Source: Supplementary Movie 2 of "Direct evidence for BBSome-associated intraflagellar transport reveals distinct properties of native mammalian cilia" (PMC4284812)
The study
The authors use adenovirus to express fluorescently tagged proteins in olfactory sensory neurons of living mouse nasal tissue, and film how motors, transport particles and cargo proteins behave in the many long cilia of these neurons.

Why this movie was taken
It is part of a test of what the homodimeric kinesin-2 motor Kif17 does in these cilia. The neurons co-express Kif17DN:GFP, a truncated dominant-negative Kif17 lacking the motor domain, and Kap3a:mCherry, a component of the other motor, heterotrimeric kinesin-2. Freshly dissected tissue is viewed en face by TIRF microscopy at 35 °C. Three stacked panels show the same field: top, Kap3a:mCherry in grey; middle, merge (Kap3a red, Kif17DN green); bottom, Kif17DN:GFP in grey. There are 275 frames; the methods give 200 ms exposures and 5–10 Hz capture for such series, but the exact interval here is not stated. No clock is printed; the scale bar's length is not given.

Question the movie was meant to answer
When Kif17 is disrupted, where in the cilia are Kap3a and Kif17DN found, do they move, and how do their signals relate to each other?

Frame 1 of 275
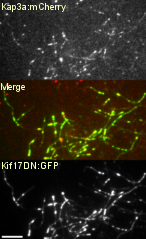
Olfactory sensory neurons each send many long cilia from a dendritic knob across the surface of the nasal epithelium, where odour is detected. Because cilia make no protein of their own, intraflagellar transport (IFT) trains must carry components along the axonemal microtubules. Kinesin-2 motors drive them toward the tip, and dynein-2 returns them. Mammals have two such kinesins: the heterotrimer Kif3a/Kif3b/Kap3, reported here by Kap3a:mCherry, and the Kif17 homodimer. Kif17DN has no motor domain, so it cannot walk by itself. It probably still pairs with endogenous Kif17 or binds train proteins, which lets the experiment ask whether the heterotrimer keeps working and whether Kif17DN rides with it.

Kif17DN has already entered the cilia: it outlines thin, curving processes, concentrated into beads and short rods joined by fainter stretches, as expected if much of it sits in discrete assemblies. Kap3a occupies many of the same beads and rods, though more weakly and over a diffuse background, so losing normal Kif17 function has not kept it out of cilia. The match is incomplete, since a few spots are Kap3a-rich with little Kif17DN. Some rounded ends may be ciliary tips, but polarity is unclear. One frame cannot distinguish moving trains from stalled accumulations.

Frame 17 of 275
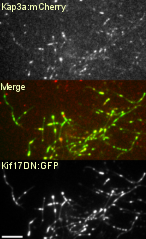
Kap3a and Kif17DN assemblies shift along cilia that themselves stay in place, the first sign that transport probably continues with Kif17 disrupted. Doubly labelled beads advance on two long cilia, one toward the bend of the upper cilium and one outward along the side process of the isolated cilium, each by roughly a tenth to a sixth of a scale-bar length with both signals together. On the short cilium near the upper edge, two doubly labelled beads close into one beside its rounded end, while a fainter bead follows from behind. That is what shared IFT trains would do, and since Kif17DN has no motor domain, something else must be carrying it. The heterotrimer is a good candidate, but dynein-2 is possible because ciliary polarity is unknown.

In the central bundle, a smooth Kap3a-lined stretch resolves into separate spots, many also holding Kif17DN, probably as trains space out. The doubly labelled short rod and the Kap3a-rich spot just below a rounded end hold position, so mobile and held assemblies coexist.

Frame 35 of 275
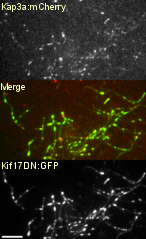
IFT-like movement continues on several cilia while material at some ends stays put. On the upper cilium, a bead carrying Kif17DN, with weaker Kap3a, advances steadily along the shaft toward the bend. On the isolated cilium, a Kif17DN bead moves up from the lower end of the shaft to the junction with the side process, and a doubly labelled bead on that process moves outward, so traffic runs into the junction and out along the process. Because the shafts barely shift, the beads are probably being carried along microtubules, though whether by heterotrimeric kinesin or dynein-2 remains unresolved.

On the short cilium near the upper edge, the merged bead now sits still at the rounded end, where the shaft stops, while the fainter bead behind keeps coming. That fits arrival and retention at an end, perhaps a ciliary tip. The Kif17DN row on the curved cilium creeps toward its bend, more slowly than the lone beads, perhaps because particles are queued. The Kap3a-rich spots hold position. Kap3a fades relative to Kif17DN across many sites, but its background dims too, so bleaching is likelier than the motor leaving Kif17DN assemblies.

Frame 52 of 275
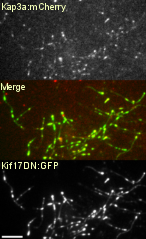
Transport continues one way on each cilium, and both proteins ride on the clearest beads. On the isolated cilium, the side-process bead moves further outward with Kap3a visible on it, and new beads enter the process from the junction behind it. On the upper cilium, the strong bead advances with a Kap3a spot, and both signals brighten at the bend, probably because a weaker bead ahead of it has arrived there.

The Kif17DN row on the curved cilium keeps moving slowly. Its evenly spaced beads give way to a smoother stretch with a strong accumulation nearer the bend, which fits trains advancing and bunching there; Kap3a is too weak on this cilium to judge. In the central bundle, beads file up toward the foot of the upright arm, filling a link between crossing cilia that was nearly empty. The cilium settling into the TIRF layer could look similar, but the beads go on advancing in order, which favours entry of trains.

The mass at the rounded end of the short upper-edge cilium, the short rod and the Kap3a-rich spots remain in place, so mobile and held assemblies coexist.

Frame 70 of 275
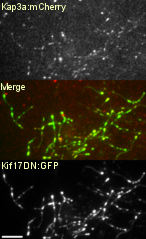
Kap3a and Kif17DN assemblies keep rearranging together, as expected if they share trains. The short doubly labelled rod draws up toward one end, which stays fixed, and the material condenses there in both signals. This is like the beads already gathered at the rounded end of the cilium above, so the rod is probably the visible end of a cilium where arriving particles pack, although a tilting segment in the TIRF layer would look similar. A second elongated assembly, below the central bundle, also becomes more compact.

Transport along the shafts remains slow and directed. The side-process bead on the isolated cilium comes close to the free end, with Kap3a still on it. On the upper cilium, the strong bead closes on the accumulation at the bend, which broadens as part of it spreads beyond the bend. Distinct beads reappear behind the strong spot on the curved cilium, as if trains were arriving while that spot stays put.

A faint bead with both proteins now emerges beside the lower Kap3a-rich spot and starts up the shaft toward the crossbar, while the spot itself stays. The upper Kap3a-rich spot also holds.

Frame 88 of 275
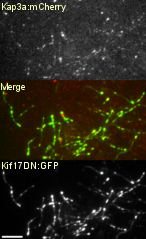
Transport delivers beads to the bend of the upper cilium and material continues past it. The strong bead reaches the accumulation there, the mass tightens, and separate beads move on beyond, with Kap3a spots at the same places. A new bead carrying both proteins enters far behind and follows the same way. The bend therefore both holds material and lets some pass, unless two overlapping cilia meet there. Tandem movement along a nearly still shaft fits motor-driven trains carrying both proteins, although Kap3a on a bead does not show that the heterotrimer is the active motor.

On the isolated cilium, one bead has reached the end of the side process and stays there, while another advances behind it. Kif17DN near the lower end of the main shaft draws into a compact mass, and Kap3a condenses at the same place, which supports shared assemblies.

A fainter bead with both proteins appears behind the compact mass of the short rod, at the distance where the shaft fades from view, so it is probably a new arrival. The faint doubly labelled bead keeps moving up from the lower Kap3a-rich spot. The spot below the rounded end stays put as Kif17DN rearranges along the adjoining arms, so the two proteins are not always coupled.

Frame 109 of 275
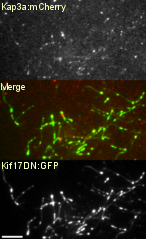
Kap3a and Kif17DN shift together at an informative place. On the isolated cilium, the doubly labelled mass near the lower end moves up toward the side-process junction. A faint Kif17DN tail still marks the shaft beyond, so the assembly moved along the axoneme and the end did not simply lift away. Its direction matches the earlier beads, which ran from this end to the junction and out to the end of the side process. If the rounded ends where beads collect are tips, this is transport toward the tip, for which the heterotrimer is the likelier carrier.

On the upper cilium, another doubly labelled bead advances toward the bend and a further one moves on beyond it, consistent with trains continuing through.

In the crossed bundle, Kif17DN from the foot of the upright arm stretches sideways as an arched link to the lower Kap3a-rich spot, and a thin Kap3a line follows the same arch. Particles are probably crossing there, or two cilia overlap. The faint bead that left earlier continues up the neighbouring shaft. The bead behind the short upper rod brightens and closes on it, so both look longer again: arrival, not detachment. The Kap3a-rich spot below the rounded end remains held.

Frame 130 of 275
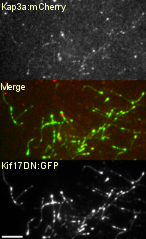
A doubly labelled assembly arrives at the lower Kap3a-rich spot from the side and turns up the next shaft. Kif17DN from the arched link gathers into a bright rod just above the spot, the link empties behind it, and Kap3a follows the same path, so the rounded spot becomes an elongated pair reaching into the rod. The order, link first and rod afterwards, favours a train passing the spot over material leaving it. The rod follows the route taken earlier by the faint bead.

On the isolated cilium, the mass moves up to the junction and thins, while a new bead with faint Kap3a appears behind it, on a second short prong of the tail. Entry behind a departing assembly fits successive trains running the same way, and the prong suggests that two cilia meet or cross here.

Kif17DN and faint Kap3a also brighten at the far end of the short upper-edge cilium, opposite its bright rounded end. Earlier beads on this cilium came from that side, so this is probably another train coming into view. The Kap3a-rich spot below the rounded end remains held.

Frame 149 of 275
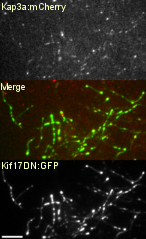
Kap3a and Kif17DN climb together away from the lower Kap3a-rich spot. The Kif17DN rod that came in past the spot slides up along its cilium until a gap opens, and the upper part of the elongated Kap3a signal moves with it, while the original Kap3a spot stays behind with less Kif17DN. The site therefore combines a mobile shared assembly, probably an IFT train that passed by, with a separate held pool of Kap3a. Joint movement makes the heterotrimer a plausible carrier, but it could still be cargo.

In the crossed bundle beside it, the nearly continuous Kif17DN signal breaks into rods, and faint Kap3a lines the upright arm, as if trains are separating and moving on.

On the short upper-edge cilium, the new bead moves in from the far end toward the bright rounded end, carrying Kap3a with it. On the isolated cilium, beads on the two short prongs of the tail, both with Kap3a, converge toward the point where the prongs meet. Two feeding paths explain the changing outline there, so no swing of the end is needed. The Kap3a-rich spot below the rounded end remains held.

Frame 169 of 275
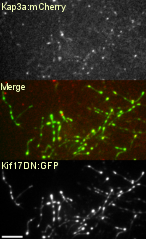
The shared Kap3a–Kif17DN assembly keeps climbing away from the lower Kap3a-rich spot. Its Kif17DN rod slides up until it nearly joins the bead at the end of the crossbar, and the Kap3a streak shifts up by the same amount while the spot remains behind. The steady, one-way progress favours a motor-driven train, and the earlier faint bead took the same route in the same direction.

On the crossbar, the elongated rod draws into a compact bead in both signals, probably as particles pack together. On the upper cilium, another doubly labelled bead advances toward the bend, where Kap3a and Kif17DN both brighten, and the short upper-edge cilium's bead also moves on with its Kap3a. On the isolated cilium, the beads from the two prongs have joined and start toward the junction together, so separate trains can share one path from there.

In the central tangle, Kap3a lines a stretch beside a bright bead where Kif17DN is relatively sparse, so the two are not strictly coupled, unless overlapping cilia contribute. The Kap3a-rich spot below the rounded end still holds.

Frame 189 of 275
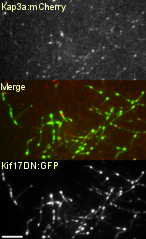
The climbing Kap3a–Kif17DN assembly reaches the corner at the end of the crossbar. Its Kif17DN rod touches the bead there, and the accompanying Kap3a streak arrives at the same place and leaves the shaft below. Moving together over this long run supports one shared train, although Kap3a's presence still does not prove it is the active motor. The lower Kap3a-rich spot stays behind and has dimmed more than the spot below the rounded end, so it may be losing Kap3a as well as bleaching. Beyond the crossbar's other end, Kif17DN now bridges to the neighbouring beaded cilium, probably through entry of particles.

Slow one-way transport continues on two cilia above the tangle, where beads with faint Kap3a advance toward brighter accumulations that stay nearly fixed. At the tangle's right flank, a bead separates from a neighbour and moves outward with Kap3a on it. On the isolated cilium, the joined assembly approaches the junction. Kap3a also lines more of a transverse cilium in the tangle. The Kap3a-rich spot below the rounded end remains held.

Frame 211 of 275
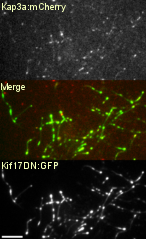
The shared Kap3a–Kif17DN assembly keeps moving at about the same pace, passing the corner without stopping. Its Kif17DN rod draws out toward the fork where one arm carries the Kap3a-rich spot and another runs sideways, leaving a thin, depleted shaft behind. Faint Kap3a extends along the same route, supporting co-transport. The corner was probably a bend or crossing, since overlapping cilia cannot be told from a branch here.

Above the tangle, a small bead carrying both proteins appears on a short process and creeps toward a fixed accumulation in both signals, as the earlier bead there did. On the upper cilium, a bead joins the accumulation at the bend, and doubly labelled material beyond it moves on. At the tangle's upper end, both signals extend into a hooked segment, probably through entry of particles.

On the isolated cilium, the joined assembly arrives at the junction and a bead passes onto the side process, with faint Kap3a. It continues the direction seen since the start, which makes the junction a route between shafts or a crossing. The Kap3a-rich spots stay held.

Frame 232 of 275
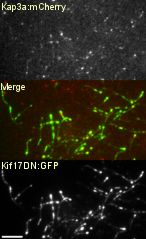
Kap3a and Kif17DN keep travelling together. On the short process above the tangle, the small doubly labelled bead reaches the fixed accumulation and the two become one short rod in both signals, so arriving trains join material held at that end. On a transverse cilium at the tangle's right flank, scattered Kif17DN beads give way to a short rod, where a distinct Kap3a streak now appears.

The climbing assembly passes onto the side arm at the fork: Kif17DN thins at the corner and lengthens on that arm, with faint Kap3a along it, while the Kap3a-rich spot on the other arm stays unchanged.

In the central bundle, a bright doubly labelled accumulation that had been fixed begins to slide back along its cilium, while another doubly labelled bead comes up to meet it. Return transport is one explanation for the backward shift; bending of that end is another. At the tangle's hooked end, Kif17DN separates from the bend and spreads outward.

On the isolated cilium, two beads now follow each other out along the side process, and a fresh bead enters a prong of the tail behind them. The Kap3a-rich spots stay held. Carrier identity remains unresolved.

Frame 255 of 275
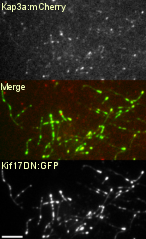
Kap3a and Kif17DN keep entering and moving along the cilia together, often joining assemblies held at an end. In the upper part of the central bundle, a bead stretches up a shaft and fills the gap toward the next bead, making a hook, and Kap3a appears along the same shaft. The gradual advance from the lower bead favours a train. The short rod above the tangle draws into one bead in both signals. On the cilium above it, the long-travelling bead reaches the mass at the rounded end and Kap3a there begins to brighten despite bleaching, as expected if the train delivers it.

On the side arm, Kif17DN clears from the inner stretch and gathers with a brighter Kap3a spot near the outer end, so the climbing assembly has delivered both proteins there. In the central bundle, the accumulation that slid back and the bead approaching it come almost together, in both signals. Below the tangle, a doubly labelled bead appears on a faint shaft, by arrival or settling.

On the isolated cilium, side-process beads advance outward while further beads enter the tail and head for the junction, continuing the same one-way supply. The Kap3a-rich spot below the rounded end remains held.

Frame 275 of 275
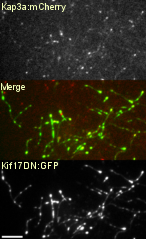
Kap3a and Kif17DN are still shifting together as the recording ends. On the crossbar, the Kap3a spot at the crossing moves toward the bead on one arm as Kif17DN fills the space between them, so the two beads become a short rod. On the opposite arm, material draws inward. Directed movement and joining there favour shared trains.

In the upper part of the central bundle, the hook opens because the Kif17DN that filled the shaft moves on up it, leaving a slanting, beaded process. The shaft itself stays where it was, so passage of a train explains the change better than a moving cilium. On the upper cilium, another bead reaches the mass at the bend, and on the short cilium beside it a further doubly labelled bead sets out from the far end. On the isolated cilium, tail beads move on toward the junction.

The Kap3a-rich spot below the rounded end never leaves. Overall, disrupting Kif17 leaves both proteins in cilia and often moving together, almost always one way on a given cilium and toward ends where they collect, though they are not strictly coupled. Without known polarity or a matched control here, the driving motor and any change in transport remain unresolved.

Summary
Olfactory cilia depend on IFT trains: kinesin-2 motors carry material toward the tip and dynein-2 returns it. Capture at 5–10 Hz would make this movie roughly 28–55 s long. At frame 1, Kif17DN fills the cilia as beads and rods, and nearly all Kap3a spots coincide with it. Throughout, beads run slowly and steadily along nearly still shafts, the clearest covering one scale-bar length in about 100–160 frames. On each cilium they run almost entirely one way, usually toward a bright rounded end or a bend where they stop and collect. Short rods that lengthen and shorten are new beads arriving and joining (frames 79–120 and 189–244). Between frames 94 and 130, a doubly labelled assembly comes in past a held Kap3a-rich spot, then climbs without stopping, past the crossbar's corner, to the end of a side arm by about frame 255. On the isolated cilium, successive beads run from the tail through the junction and out along the side process. From about frame 205, one accumulation slides slowly backward, the only clear exception. Kap3a dims, mostly by bleaching. Overlapping cilia and the TIRF layer leave some routes uncertain, and frames look averaged over about four.

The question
The movie answers it largely. Both proteins occupy ciliary shafts, bends and rounded ends (frames 1, 70, 275). Both move: Kap3a is detectable on most moving Kif17DN beads, travelling the same way at similar speed (best at frames 1–70, 109–255). The ratio varies several-fold between beads, so bleed-through cannot explain the whole match. Coupling is incomplete: Kap3a-rich spots stay put throughout, and Kap3a is weak on some beads. In cultured mammalian cells, Kif17 needs binding to the IFT-B complex to enter cilia (PMC5808637), so Kif17DN may ride as train cargo. If the rounded ends are tips, the motion is mainly anterograde and the heterotrimer is the likely carrier. No knob is in view, the time base is not printed and there is no matched control, so polarity, motor identity and any effect on transport remain unproven.

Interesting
1. Movement is nearly one-way on each cilium. In Supplementary Movie 1, which has no Kif17DN label, Kap3a and dynein-2 tracks cross in both directions. Here return traffic may be rare, too dim, or these proteins may leave trains at the end and diffuse back. The one-way pattern is certain, its cause is not. Matched imaging with and without Kif17DN, plus labelled dynein-2, would test it.

2. Trains deliver to end accumulations. At the short upper-edge cilium, Kap3a brightens as a bead joins (frames 244–275), despite bleaching. On the curved cilium, a second Kif17DN mass creeps up and joins the first by about frame 232, as Kap3a there rises too. Confidence is good for delivery, moderate that these ends are tips. Basal-body and membrane markers, and FRAP, would help.

3. A Kap3a-rich spot below one rounded end keeps most of its signal, while the lower spot loses about half. Both could be immobile Kap3 pools, membrane-associated aggregates or overexpression artefacts. Their persistence is certain, their nature is not. FRAP, plus labelling of Kif3a and an IFT protein, would test whether they exchange and contain whole motors.

